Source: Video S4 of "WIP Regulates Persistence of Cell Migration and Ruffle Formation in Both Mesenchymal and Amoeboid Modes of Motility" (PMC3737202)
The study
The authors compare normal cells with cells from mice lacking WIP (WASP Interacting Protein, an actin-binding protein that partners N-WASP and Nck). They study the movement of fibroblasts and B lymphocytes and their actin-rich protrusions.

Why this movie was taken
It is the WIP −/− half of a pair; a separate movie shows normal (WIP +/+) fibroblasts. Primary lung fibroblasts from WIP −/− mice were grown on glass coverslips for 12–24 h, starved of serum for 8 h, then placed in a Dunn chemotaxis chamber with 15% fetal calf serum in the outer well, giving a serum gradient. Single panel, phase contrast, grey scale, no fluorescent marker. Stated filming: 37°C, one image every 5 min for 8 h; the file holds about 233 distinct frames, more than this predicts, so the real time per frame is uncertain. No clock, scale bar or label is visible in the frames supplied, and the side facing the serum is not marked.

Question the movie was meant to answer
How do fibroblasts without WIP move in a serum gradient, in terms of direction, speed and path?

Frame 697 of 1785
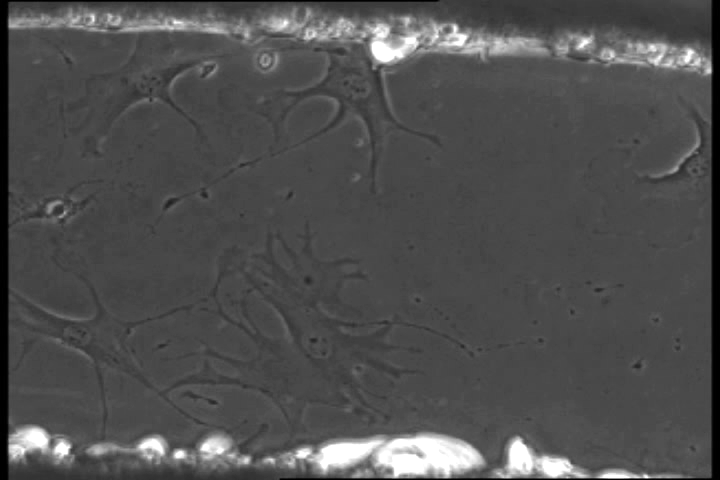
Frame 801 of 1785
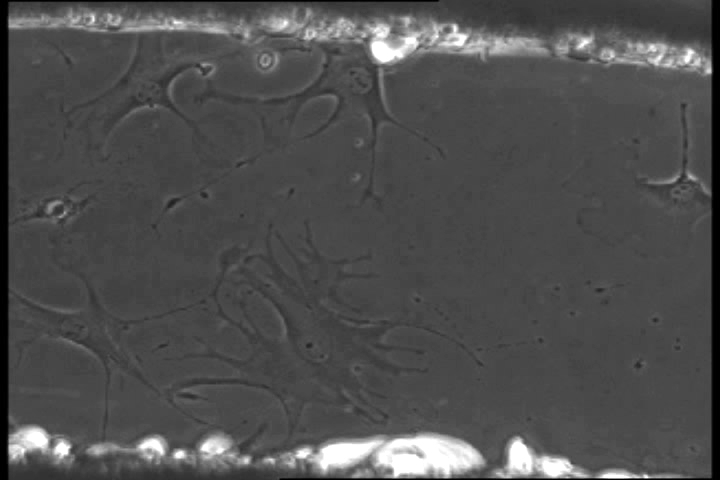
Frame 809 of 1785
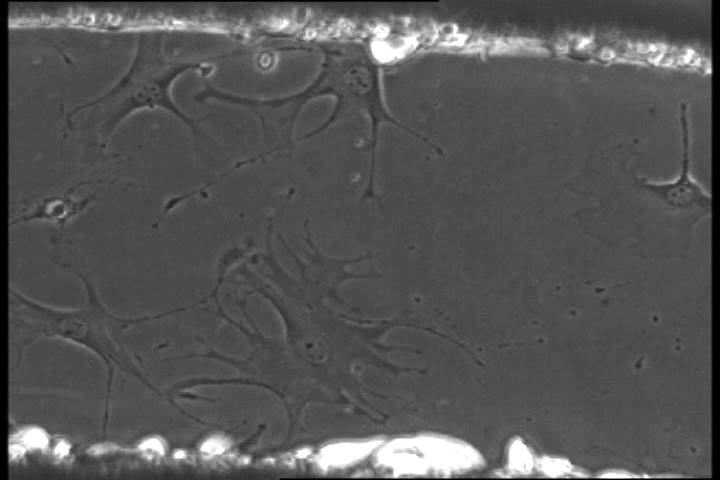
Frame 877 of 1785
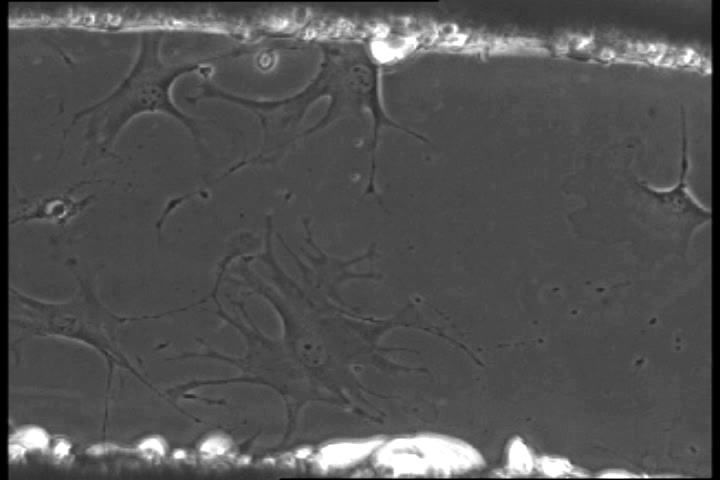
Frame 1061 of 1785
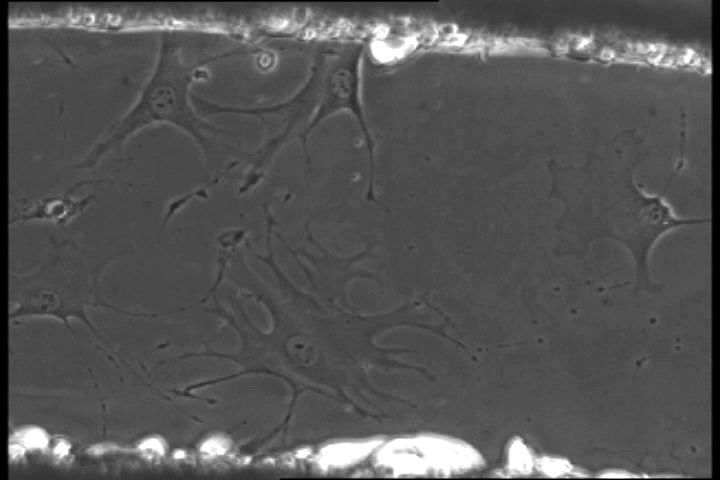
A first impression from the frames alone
Two fibroblasts drift apart, become linked by an arm, then approach each other almost together. Seen: the distance between the two nuclei grows from frame 5 to about frame 690 and then plateaus. By frames 776-809 an arm from the long-process cell reaches the neighbour's concave flank. From about frame 947-1033 both nuclei reverse and approach each other, closing by roughly three nuclear diameters by about frame 1345. The spacing then nearly stops changing, while the linking arm becomes a thin, straight band by frames 1419-1505. Established: colliding fibroblasts commonly show contact inhibition, retracting and moving apart, and fibroblasts can also pull on each other through contacts. Inference: the link may carry tension and draw the bodies together, or steer both fronts. The earlier notes treated these two paths as independent. If they are coupled, neither the neighbour's reversal nor the long-process cell's net displacement is clean evidence about the serum gradient. With one pair, coincidence is possible.

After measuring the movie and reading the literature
Two touching fibroblasts part, then approach each other
One pair of mouse fibroblasts lacking WIP drifts apart and then both cells turn back towards each other, but they turn before the visible arm is pressed against the neighbour's body, and an unjoined pair in the same movie closes by as much, so nothing here shows that the arm draws them together.

The tests that would show pulling - cutting the arm, measuring traction, counting many linked and unlinked pairs - cannot be run on this movie. The two that could be run, timing and comparison with other pairs, came out against the arm as starter.

The movement itself is real in one pair of cells. Their nuclei are 142 px apart at the start, 205-214 px apart from about frame 665 to 913, and 124 px apart at frame 1396. Both contribute almost equally, about 40 px each. Nuclei are easy to follow by eye, and a fixed bead shows little drift.

Timing: the arm comes near the neighbour by about frame 775-800, but a bright halo remains between it and the neighbour's thick flank. The halo peaks near frame 900 and fades only by about 1000-1025. The long-process nucleus turns at about frame 913 and the neighbour at about 946. The approach thus begins before thick contact, and the neighbour's flank moves onto a nearly stationary arm tip. Thinner contacts are not excluded: lamellae seem to overlap from about 775-850, and a thread along the bridge edge reaches the other cell's side by about 550-600, though no approach followed for some 300 frames.

Comparison: among 10 pairs of 5 nuclei, two close by at least 80 px in a window of the same length. One is this pair (83 px); the other, the neighbour and the distant cell, closes by 95 px in the same window with no visible link. In the wild-type movie one arm-joined pair converges, but only one cell does the moving: 101 px, against -8 px for its partner. Mutual approach therefore repeats in 0 of 1 pair.

For coupling stand the near-synchronous reversals, the equal shares, and an arm that shortens from about 100 to 45 px and becomes straight. Straightness would fit a loaded adhesion, but no break or recoil tests it. About half of the neighbour's later movement is across the arm. Velocity correlation is weak once the shared onset is set aside (0.27; detrended 0.22), and the whole-movie value is not unusual under circular shifts (fraction 0.08). The apparent final rest is partly a frozen picture after frame 1504.

The source paper pools tracks and does not discuss contacts in the passages and figures read; its individual-track figure could not be opened. Approach on lamella overlap and tension across contacts are known. My conclusion (inference): ordinary migration plus adhesion, cause of the reversals unknown. It remains sensible not to treat touching cells as independent in a gradient assay.

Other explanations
1) Tension through the thick arm started the approach: the timing test came out against it. About 8%.
2) Thin contacts (edge thread from about 550-600, lamella overlap from about 775-850) triggered or pulled both cells: for, near-synchrony; against, the thread was present through a long phase (600-900) with no approach and its attachment at R is not resolved. About 20%.
3) Tension after contact sustained an approach it did not start: for, arm shortening and late straightness; against, R migrating towards L would look the same, there is no break or recoil to read, and L-far closes as much without a visible arm. Compatible with the best explanation; not decidable here.
4) Shared response to serum: opposite x directions argue against it; the gradient side is unmarked. About 5%.
5) Image artefact: nuclei are distinct throughout; only the still period after 1504 is artefactual. About 2%.
Statistics: whole-movie smoothed velocity correlation 0.51, circular-shift fraction 0.08, higher (0.59) at lag +8; 0.93 over frames 913-1012 is only the shared onset; before it -0.48 and -0.18; linked phase 0.27, or 0.22 detrended; afterwards -0.22. Coupling is not established.

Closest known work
PMC4398973 (opened, passages) is nearest: Drosophila hemocytes in collision accelerate towards each other on lamella overlap, become joined by an actin fibre under tension, then repel; it states that chick heart fibroblasts also accelerate briefly towards each other (citing Abercrombie & Heaysman 1953, not opened). Same: overlap, approach, linking fibre. Differs: minutes rather than about 2 h, force measured by laser cutting, repulsion follows. What is left as new is only one long approach without separation, cause unknown.
PMC4761371 (opened, passages): review; tension across contacting lamellae long established. Differs: general, ends in separation.
PMC5161303 (abstract opening only): collisions on micropatterns include reversing, sticking and walking past.
PMC12205308 (abstract opening only): fibroblasts shift between repulsion and clustering.
No paper on collisions of WIP-null fibroblasts came up in one search.

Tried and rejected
My first filing called the wild-type pair a repeat; measuring each cell's share showed a one-sided approach, so this is withdrawn. First automatic track of L's nucleus slipped onto a nearby edge and was replaced by hand picks plus constrained refinement. Patch registration of the stuck cell failed. Arm path at frame 1249 took the wrong route. Zero-lag velocity correlation rejected as proof of coupling. The WT left-hand group gave no clean pair. The distant cell has trailing threads leaving the field, so it is an imperfect unlinked control. Tests that cannot be run here: cutting the arm, traction, adhesion markers, enough pairs for a rate. Further literature searches found nothing closer.

